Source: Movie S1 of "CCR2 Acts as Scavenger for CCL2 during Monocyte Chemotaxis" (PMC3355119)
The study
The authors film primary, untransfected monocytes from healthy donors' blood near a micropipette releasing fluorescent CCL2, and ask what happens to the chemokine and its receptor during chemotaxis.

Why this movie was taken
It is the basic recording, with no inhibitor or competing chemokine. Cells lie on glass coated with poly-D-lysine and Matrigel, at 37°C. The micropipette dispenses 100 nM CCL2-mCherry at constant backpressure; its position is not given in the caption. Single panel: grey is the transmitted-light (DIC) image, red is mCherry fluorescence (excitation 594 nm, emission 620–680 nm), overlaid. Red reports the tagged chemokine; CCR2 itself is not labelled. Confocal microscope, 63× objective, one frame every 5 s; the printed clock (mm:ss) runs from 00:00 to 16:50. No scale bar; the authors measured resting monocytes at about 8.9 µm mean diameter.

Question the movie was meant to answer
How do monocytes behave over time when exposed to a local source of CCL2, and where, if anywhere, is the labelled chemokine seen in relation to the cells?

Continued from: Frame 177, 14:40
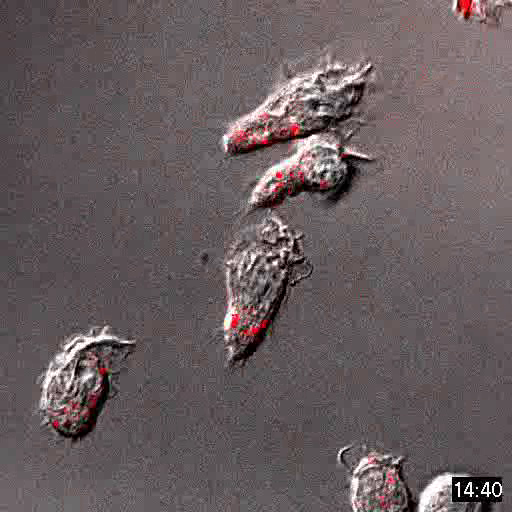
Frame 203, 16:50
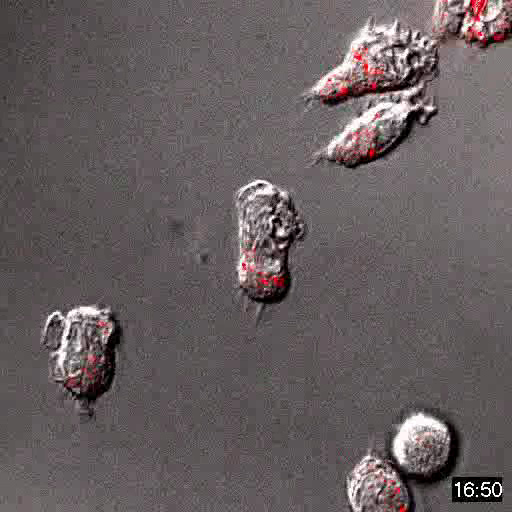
The monocytes converge on a CCL2 source that now stays nearly still just inside the field's edge. The leader throws out long frontal processes until 15:25, replaces them with a ruffled fan and pulls its rear forward about 14 µm. Its formerly stalled neighbour fans out, swings an arm against the leader's front around 15:25–15:45, then streamlines toward the source, gaining about 15 µm in front. That recovery beside the leader weakens my idea that shielding caused its stall. The lower cell's rear catches up about 9 µm, mostly before 15:45, leaving retraction fibres, as if myosin outpaced adhesion release.

CCL2-mCherry spots leave the neighbour's front and stay in the middle and rear of the migrating cells, behind their ruffles, favouring endosomal carriage. A ruffled cell at the pipette is labelled most strongly, though the pipette's own fluorescence overlaps it. The central cell remains in place with scattered spots, while its round neighbour slides about 9 µm without polarizing, so ligand exposure and uptake don't guarantee migration.

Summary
Human monocytes turn a local CCL2 source into directed crawling. At 00:00 seven cells are round and unpolarized. The pipette arrives at 00:25, ruffles start within 5–10 s, by 00:45 most cells have them around much of their edge, and by 02:10 they favour the source-facing side. CCR2–Gi signalling probably drives actin assembly there, with myosin contracting the rear; none of these is labelled.

From 03:20 to 06:15 three cells begin sustained migration by alternating steps: a lamella or arm extends, cytoplasm fills it, then the rear retracts, sometimes leaving retraction fibres. When the source moves sideways (09:50–13:35), these cells build new fronts and re-steer, and by 16:50 several have converged on it.

CCL2-mCherry first appears as faint spots near ruffled fronts (02:10–02:45). It then accumulates as brighter clumps, mostly in the middle and rear of migrating cells, consistent with CCR2-mediated uptake into endosomes carried behind the front. Responses vary: the central cell ruffles and takes on label but barely travels, and the right cell of the pair raises a source-facing lobe around 01:25, then rounds up and stays round.

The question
The movie answers the behavioural part clearly: most monocytes ruffle, polarize and crawl toward the CCL2 pipette (03:25, 06:15, 09:30), and re-steering between 09:50 and 12:25 argues against a fixed heading. There is no buffer-only pipette, but in the companion movie with a CCR2 antagonist three cells beside the same kind of pipette neither crawl nor gain label in 12 min, so flow alone is an unlikely cause.

It answers the location part only partly. Labelled chemokine becomes associated with cells as discrete, lasting spots, mostly behind the ruffles in migrating cells (06:15, 09:30, 16:50). Their persistence and position favour endosomes, but a flat overlay can't separate interior from surface. The antagonist movie indicates that labelling needs CCR2, and in the pertussis toxin movie spots still accumulate in cells that ruffle but don't travel, so Gi seems needed for migration rather than uptake. This movie alone shows neither, nor whether uptake alters the gradient.

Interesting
1. Ligand position tracks polarity. In the far-left cell, label moves to the new rear after turning (around 10:35), and in the lower cell it stays about 4–6 µm behind the cell's centre from 06:15 on. In the barely moving central cell it lies about 1 µm on the source-facing side of centre from 03:20 to 08:05. Endosomes may be positioned by the polarized cytoskeleton. I am moderately sure, as exceptions occurred. Test: image labelled endosomes and CCL2 in 3D while moving the pipette, with and without myosin or microtubule inhibitors.

2. The right cell of the pair ruffles toward the source within a minute, then rounds up and gains almost no label. It evidently can respond, so it may have little CCR2, desensitize quickly, adhere poorly, or be a contaminating lymphocyte. The brief response is clear, the cause a guess. Test: stain for CD14 and CCR2 after filming, and compare label with migration cell by cell.

3. Large hollows in ruffling cells (07:35–09:30) lack obvious luminal label. If they are macropinosomes, fluid uptake probably contributes little visible ligand, but dilute CCL2 inside could be undetectable and they may be open ruffle cups. I have low confidence. Test: add fluorescent dextran and block CCR2 or macropinocytosis separately.

